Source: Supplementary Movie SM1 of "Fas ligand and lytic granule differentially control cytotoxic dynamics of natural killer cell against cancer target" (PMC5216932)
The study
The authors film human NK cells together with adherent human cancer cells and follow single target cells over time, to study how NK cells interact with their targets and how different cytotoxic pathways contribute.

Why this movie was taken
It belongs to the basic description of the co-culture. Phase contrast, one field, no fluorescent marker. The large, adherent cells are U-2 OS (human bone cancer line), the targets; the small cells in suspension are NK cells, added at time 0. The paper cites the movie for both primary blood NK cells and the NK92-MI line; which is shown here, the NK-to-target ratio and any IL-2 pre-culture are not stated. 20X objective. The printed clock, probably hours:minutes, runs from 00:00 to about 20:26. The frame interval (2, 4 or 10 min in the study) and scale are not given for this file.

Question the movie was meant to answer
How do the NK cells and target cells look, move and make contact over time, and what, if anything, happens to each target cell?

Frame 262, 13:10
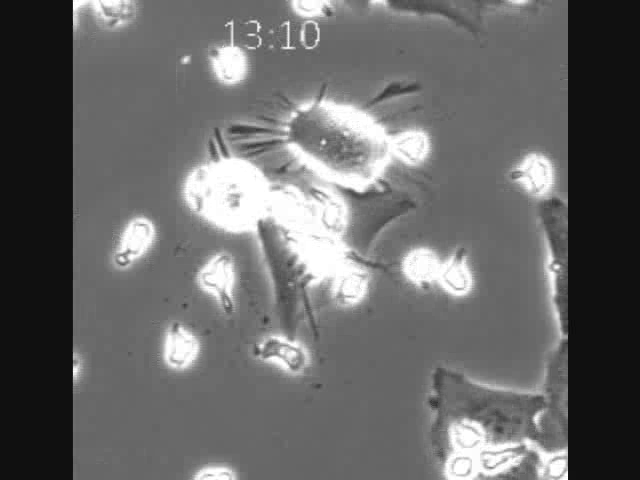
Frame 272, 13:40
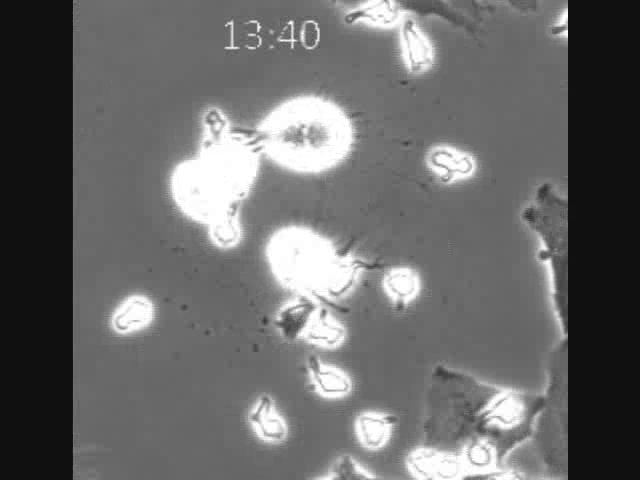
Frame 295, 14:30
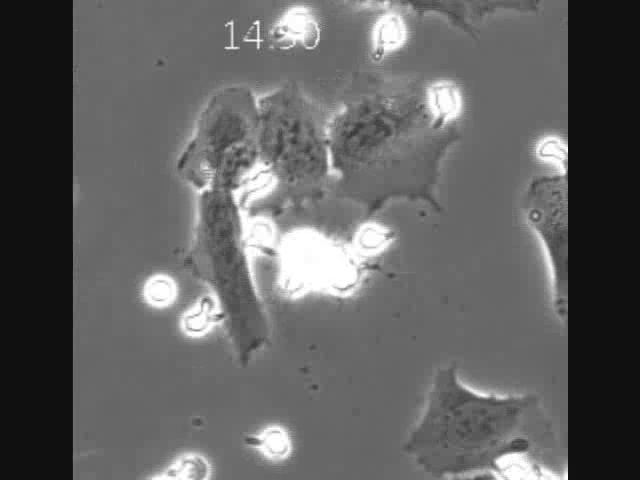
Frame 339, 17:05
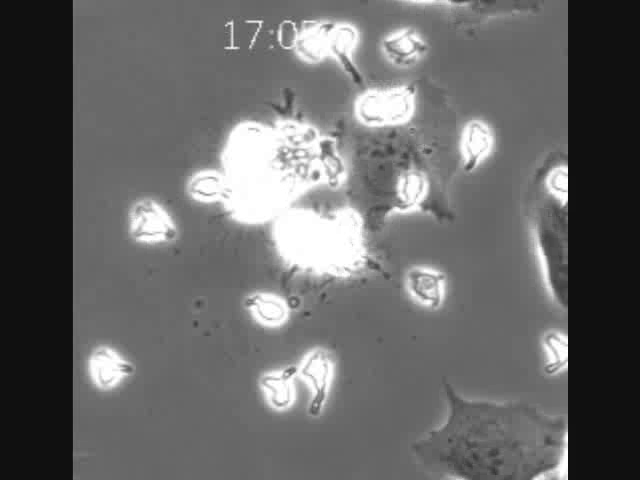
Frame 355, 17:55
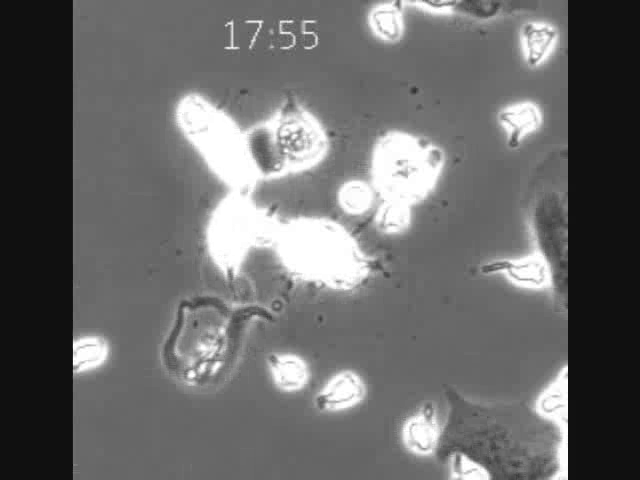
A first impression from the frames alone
Daughters fail in strict neighbour order, as if collapse passes along the row. Seen: the lower daughter contracts first (about 16:05-16:20), then the upper-left (by 16:35), the middle (16:45-17:05) and the right-hand one (17:45-17:55). Each is the next neighbour along the row. Only 2 of 24 possible orders run end to end, so chance is possible but not the obvious reading. Inference: NK cells may be handed from one target to the next, a local NK crowd may advance, or a dying cell may sensitise its neighbour through loss of junctions, released signals or bystander death ligand. An isolated peripheral target under NK contact stays spread, which fits a neighbour effect but does not show it.

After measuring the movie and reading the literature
Four daughter cells collapse roughly in row order
In one group, four newly divided cancer cells among natural killer cells collapsed one after another along a row, but the row is also two sister pairs and the first two cells changed together, so the film cannot show that collapse passed from neighbour to neighbour.

The tests that would decide this, many islands scored against shuffled order, a caspase reporter and tracked NK cells, cannot be run here. The evidence is 4 cells in 1 island.

Two U-2 OS cells divide at about 13:40 and their four daughters spread in a bent row: lower, upper-left, middle, right. All 4 of 4 collapse between about 16:00 and 17:55. Only middle and right balloon, so death is clear in 2 of 4.

By full collapse the first reader's order is right: lower by 16:15, upper-left by 16:35, middle by 16:50, right by 17:50. By first visible change it is not strict: upper-left darkens with, or one image before, lower. Middle loses nuclear contrast in the image in which upper-left rounds, while right is unchanged, so focus is not the cause. Halo may add to the signal at the shared edge. Right follows an hour later.

The row is also two sister pairs. The left mother gave upper-left and lower; the upper mother gave middle and right. An end-to-end order is 2 of 24 by chance, and 2 of 8 once sisters go together. Sisters sharing fate without a proximity effect is known for cisplatin. Here, though, timing supports it in only 1 of 2 pairs: middle and right are 60 min apart, while the non-sisters upper-left and middle are within 15.

Earlier collapses in the island speak against prompt contagion: 3 of 3 clear touching neighbours went on to divide. The middle original stayed spread for hours beside the first corpse, but its health is uncertain. In SM2 and SM4, 0 of 2 collapses spread, with only minutes of follow-up.

NK contact does not settle it. Lower had contact in 74% of images, upper-left 42%, middle 68%, right 68%, and the surviving peripheral cell 100%; middle had no separate NK cell in the 9 images before it changed. Fresh NK cells can kill slowly after brief contacts, so missing late contact does not prove a bystander signal.

For a neighbour effect stand the near-simultaneous change of upper-left and middle and the survival of the one isolated cell. Cause is untested throughout. The paper's text, Figs 1, 3 and 4 and supplement do not discuss death order or sisters. I rate separate NK-driven collapses about 60%, neighbour sensitisation about 18% and NK crowd or hand-over about 15%.

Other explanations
1. Neighbour sensitisation (lost junctions, released signal, bystander ligand), about 18%. For: middle loses contrast in the image in which upper-left rounds, from the shared edge, with no separate NK cell in 9 of 9 images before; isolated cell survives. Against: first two cells change together; 3 of 3 earlier touching neighbours divided instead; the shared edge is also where halo falls. Mechanism untested.
2. NK crowd advancing or hand-over, about 15%. For: lower has contact in 74% of images before f318; right is crowded from f337 (mostly 2-5 NK cells per image). Against: middle has none close just before; peripheral cell survives 100% contact; no NK cell was tracked. FasL delay means contact timing cannot decide.
3. Mechanical drag of middle by rounding upper-left, about 6% as sole cause. For: middle is pulled and folded leftward at f332-344. Against: middle later balloons.
4. Image artefact, about 1%: background 104-108 and right cell unchanged while middle changes; halo may inflate part of the middle signal.

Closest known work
PMC6299096 (nearest; passages opened): sister colon cancer cells share fate under cisplatin while unrelated cells equally close do not. Same confound, with the control missing here; drug, not NK cells.
PMC10850087 (passages opened): sister ovarian cancer cells share transcriptional states that prime NK response; sequencing, no death order.
PMC8410835 (passages opened): CTL sublethal hits add up; one CTL can kill neighbours serially; T cells.
PMC5216932: source, opened.
Abstract only: PMC1828617 (NK serial hits), PMC11947162 (ferroptosis spreads through membrane contact), PMC5570333 (bystander killing by T cell engagers).
Left as new: only one filmed example of two adjacent sister pairs collapsing consecutively under NK cells. No general rule.

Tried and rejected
Focus or exposure shift for the middle cell (rejected). NK hand-over just before collapse (not supported for the middle cell, approximate counts). Post-mitotic state as sufficient cause: the lower-right peripheral cell appears after a round mitotic-looking cell at 11:20-11:45 and survives (1 cell, lineage not proven). Strict order by first change (not supported). Corrected from my first draft: the left cell did not touch the first collapsed cell, and the middle original's health after 9:00 is uncertain. Searches for NK killing spreading between neighbours and for sister-paired death under live NK attack gave no direct match; open titles and abstracts only.

